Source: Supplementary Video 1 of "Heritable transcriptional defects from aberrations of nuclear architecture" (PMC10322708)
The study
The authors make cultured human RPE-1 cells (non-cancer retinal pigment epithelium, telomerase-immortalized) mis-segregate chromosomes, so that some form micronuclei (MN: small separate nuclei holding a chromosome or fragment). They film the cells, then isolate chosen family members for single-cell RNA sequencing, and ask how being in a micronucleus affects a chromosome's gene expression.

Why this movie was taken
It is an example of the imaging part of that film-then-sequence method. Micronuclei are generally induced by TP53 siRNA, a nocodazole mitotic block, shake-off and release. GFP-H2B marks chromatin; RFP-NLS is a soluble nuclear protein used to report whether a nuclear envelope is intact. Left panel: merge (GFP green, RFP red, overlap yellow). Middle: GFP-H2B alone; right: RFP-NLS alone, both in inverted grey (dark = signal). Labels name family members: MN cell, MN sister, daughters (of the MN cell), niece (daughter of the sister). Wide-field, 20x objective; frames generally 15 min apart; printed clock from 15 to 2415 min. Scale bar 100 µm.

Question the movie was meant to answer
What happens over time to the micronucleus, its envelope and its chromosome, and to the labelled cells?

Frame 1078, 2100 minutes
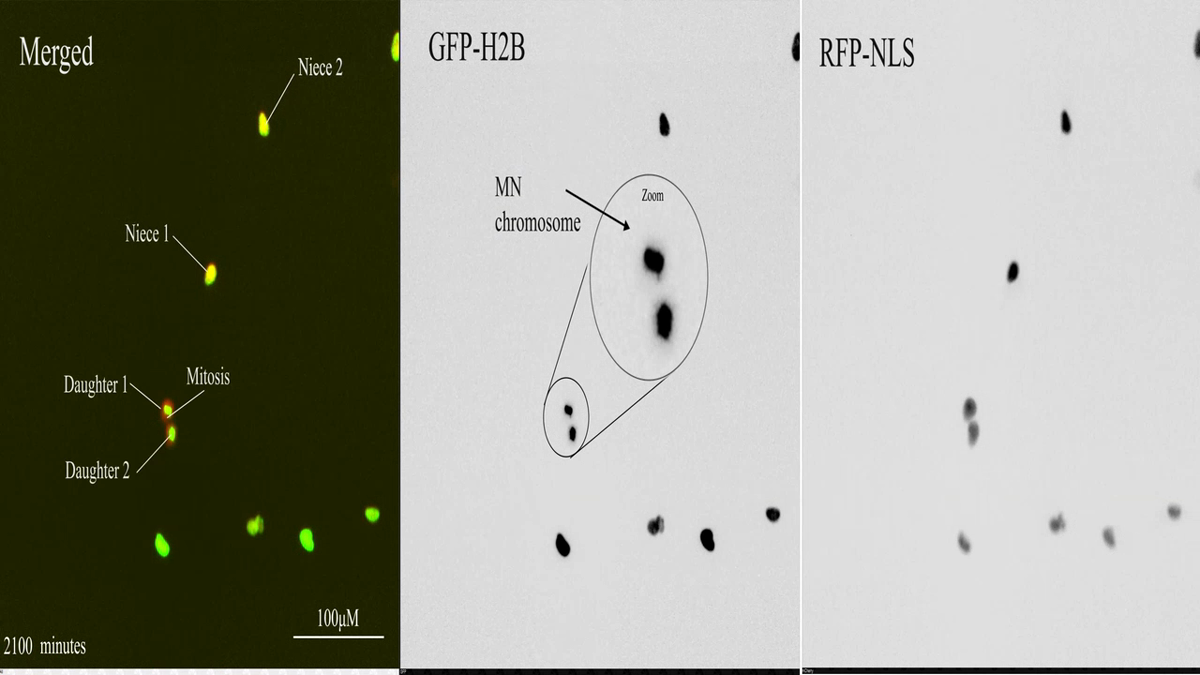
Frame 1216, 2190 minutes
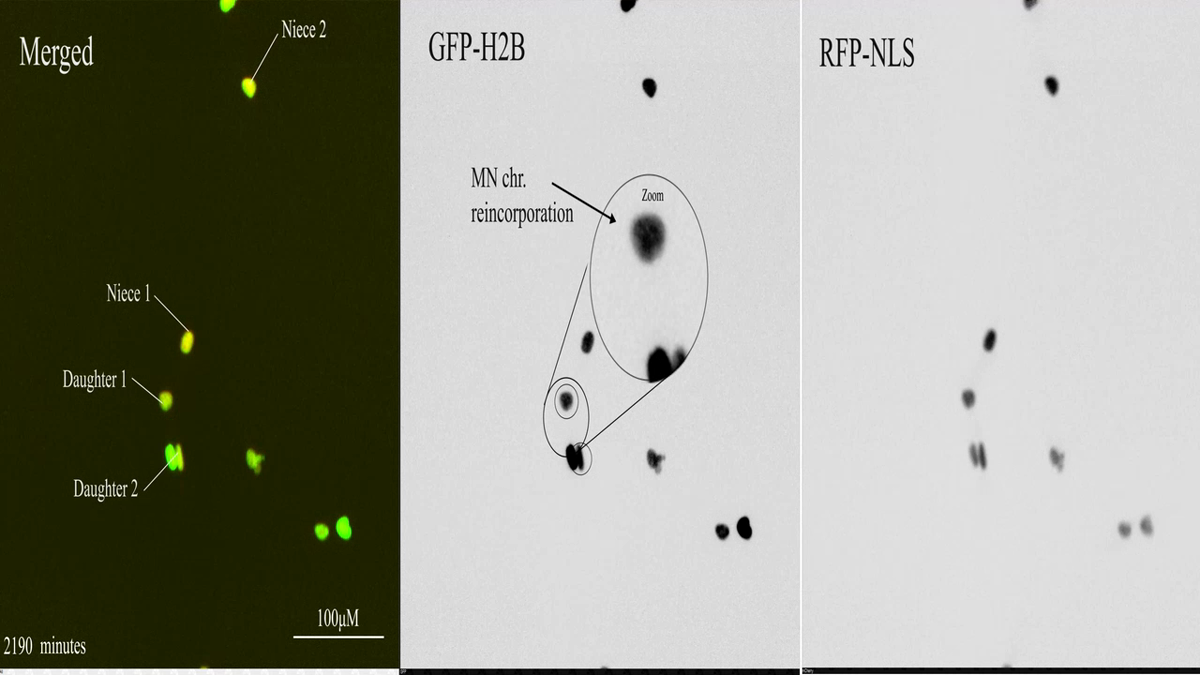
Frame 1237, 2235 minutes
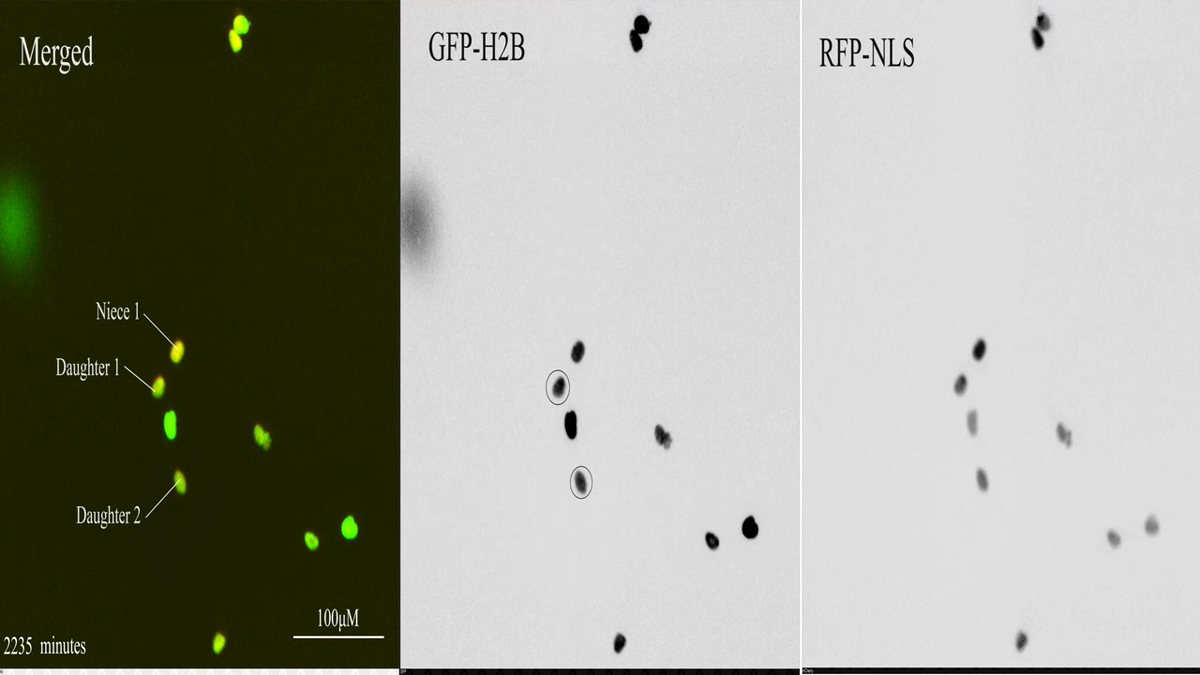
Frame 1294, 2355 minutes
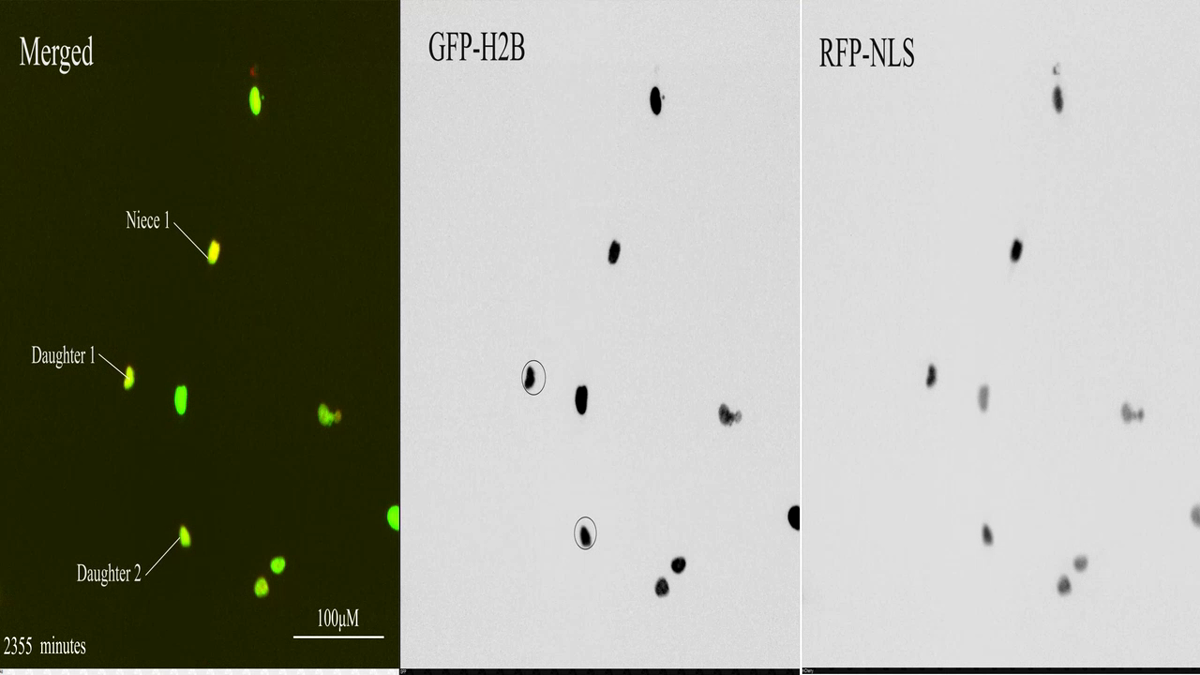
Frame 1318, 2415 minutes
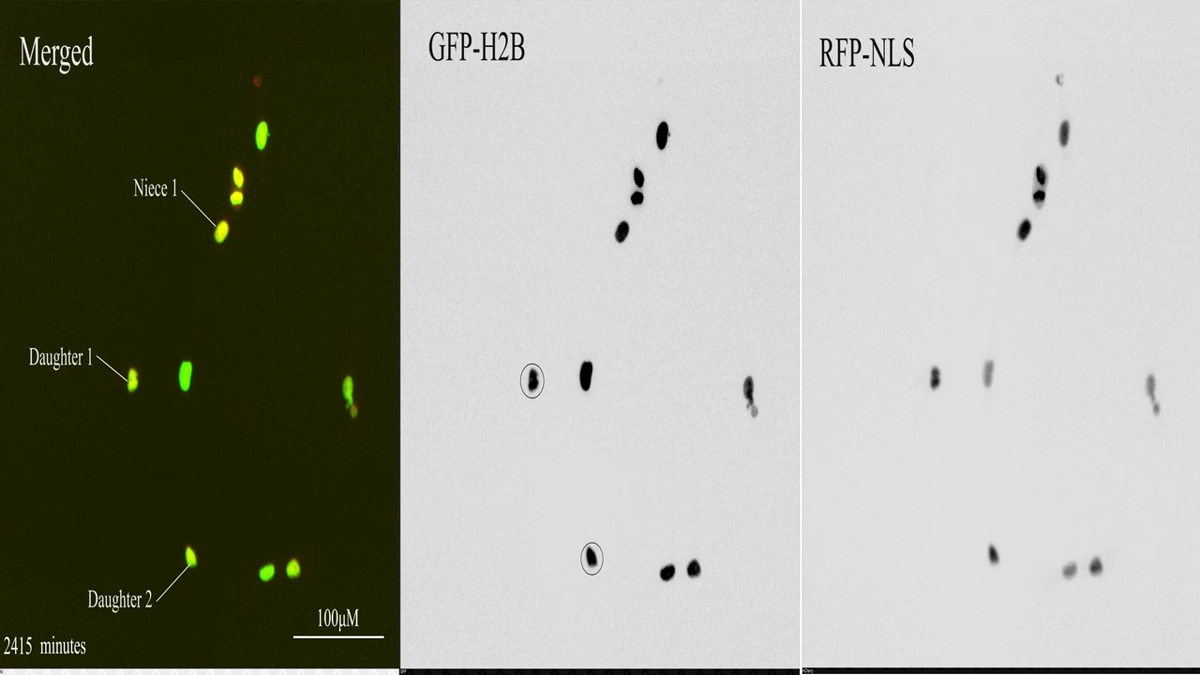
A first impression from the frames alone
Both MN-cell daughters stay low in nuclear RFP-NLS for hours after division, while the nieces refilled quickly. Seen: at 1740 minutes, about 75 minutes after the sister's anaphase, both nieces already hold dense nuclear RFP-NLS. The MN cell was similarly dense just before its own mitosis. Its two daughters look clearly paler in RFP-NLS from 2190 minutes and stay paler than niece 1 to 2415, although their H2B has become dense again by about 2325; the RFP-to-H2B balance has shifted. The notes report that import resumed, but not this deficit. Inference: import could be weaker, reporter synthesis lower, or reporter lost at mitosis. Because both daughters show it, a simple effect of the reincorporated chromosome in daughter 1 is less likely than something inherited from the MN cell. The nearby cell with a clumpy mitosis around 1485 minutes also leaves RFP-poor daughters, so abnormal divisions might be followed by poor RFP-NLS recovery. The display is dark-saturated, so the parental level is uncertain.

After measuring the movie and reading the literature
Pale daughter nuclei inherited a reporter-poor mother's share
In both films of this kind, the two daughters of the micronucleated cell look pale mainly because their mother already held about a third less red nuclear reporter than her sister before dividing; the daughters recovered most of what she had, then gained more only slowly.

What could not be tested comes first: import rate, reporter mRNA, raw unclipped images, and sister pairs known to lack micronuclei. So the cause is open; only reporter totals were measured, in two families.

A nucleus can look pale after division because it fails to draw its proteins back in, or because it was given little. The contrast the first reader saw is real in 4 of 4 daughters. In Video 1 at 2175 min the daughters measure 248 and 210 and niece 1, in the same frame, at least 362; at 2415 min 264 and 209 against 394.

Saturation hid the reason. Before mitosis the micronucleated (MN) cell looks as black as its relatives because the display clips. Once the envelope opens the reporter spreads and can be read: 509-525 for the MN cell, at least 746-755 for her sister. Her daughters' nuclei together hold about 460, or 83-90% of her total depending on method. The one clumpy-mitosis neighbour measured also keeps its total, about 340 before and 136+207 after.

Video 2, much less clipped, repeats this in a second family: MN cell 854-865 at mitosis, sister 1261-1311; daughters 792 together. There the nieces recover 86-98% of their mother's total and the daughters 84-92%, so recovery after division is similar. The branches are level at 600 min, then the MN cell flattens. Over the generation both MN cells gained reporter about 2.3-2.4 times more slowly, despite a longer interphase.

Several measurements cut the other way. In Video 1 the MN cell already began lower (282 vs 328). In Video 2 one daughter showed the highest perinuclear ring (2.1% against at most 1.4% in nieces), so a small import shortfall there is not excluded. And the RFP-to-H2B ratio, not low in that MN cell before division (1.40 vs 1.32), fell in both daughters while the nieces' rose. Halving therefore explains the first gap; the slow later gain may include lower RFP synthesis, as the first reader allowed. The reader's idea of something inherited from the MN cell holds; import failure or poor recovery after abnormal division is not supported as the main cause.

Longer interphase in micronucleated cells is known. Inherited expression fluctuation without micronuclei is an equal worry, and an RPE-1 study found no strong micronucleus-specific response. In the parts I read, the source paper uses RFP-NLS to call rupture and does not compare branch totals; several Extended Data figures stayed unopened. What remains is a modest lead for many families and proper controls.

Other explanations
1) Weak import in daughters as main cause: nuclear recovery of the mother's total matches nieces in Video 2; against it also 3 of 4 ring tests. The one high ring (2.1%) leaves a small contribution possible in one daughter. About 5%.
2) Reporter lost at mitosis: 8-17% is missing from nuclear masks depending on the method, but nieces also lose 2-14% in Video 2; it cannot make a 30% gap alone. About 5%.
3) Lower RFP synthesis after division: likely an ADDITIONAL contributor. Video 2 D1 +14% in 255 min vs nieces +22-24%; D2 about +5% in 165 min vs +12-13%; RFP-to-H2B falls in 2 of 2 daughters and not in nieces. Video 1 daughters nearly flat. D1 over 165 min (+11.5%) nearly matches nieces, so the difference is modest.
4) Display or bleaching: excluded as sole cause by same-frame nieces; clipping does hide the mother's deficit before mitosis.
5) Abnormal division causes poor recovery: 0 of 1 tested.
6) RFP transgene on the silenced chromosome: GFP also lags in the Video 2 mother (562 vs 783), but the later RFP-specific fall in daughters keeps it open; under 7%.
7) Label swap at 2190 min: intensities continue (D2 210 to 202; neighbour 159 to 164), so unlikely.

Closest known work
Nearest: PMC9968706 (passages opened): HeLa live imaging; micronucleated cells proliferate less and have longer mitosis and interphase. Same: slower micronucleated lineage. Differs: genotoxins, no reporter totals, no sister comparison. Left as new: only the reporter totals, in 2 families.
PMC12129451 (passages opened): RPE-1 cells with none, intact or ruptured micronuclei; no strong unique transcriptional response, changes follow aneuploidy. Argues against a micronucleus-specific cause.
PMC12271079 (passages opened): model in which inherited transcription-rate fluctuations make sister pairs alike; offers an explanation without micronuclei.
PMC7502055 and PMC5364389: only search openings read.

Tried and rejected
Interphase values of sister, MN cell and nieces in Video 1 are clipped: lower bounds only. GFP-H2B in Video 1 is spoiled by zoom overlays, text and clipping; GFP used from Video 2 only, and not at mitosis. Ring test is low-sensitivity at 20x widefield, and one of four daughters came out high. An unlabelled early pair at right of Video 1 also differs (336 vs 216), micronucleus status unknown: a count in favour of ordinary asymmetry, not a clean control. Videos 4-6 not comparable. Six literature searches found no such comparison; the tool sees open titles and abstracts only.

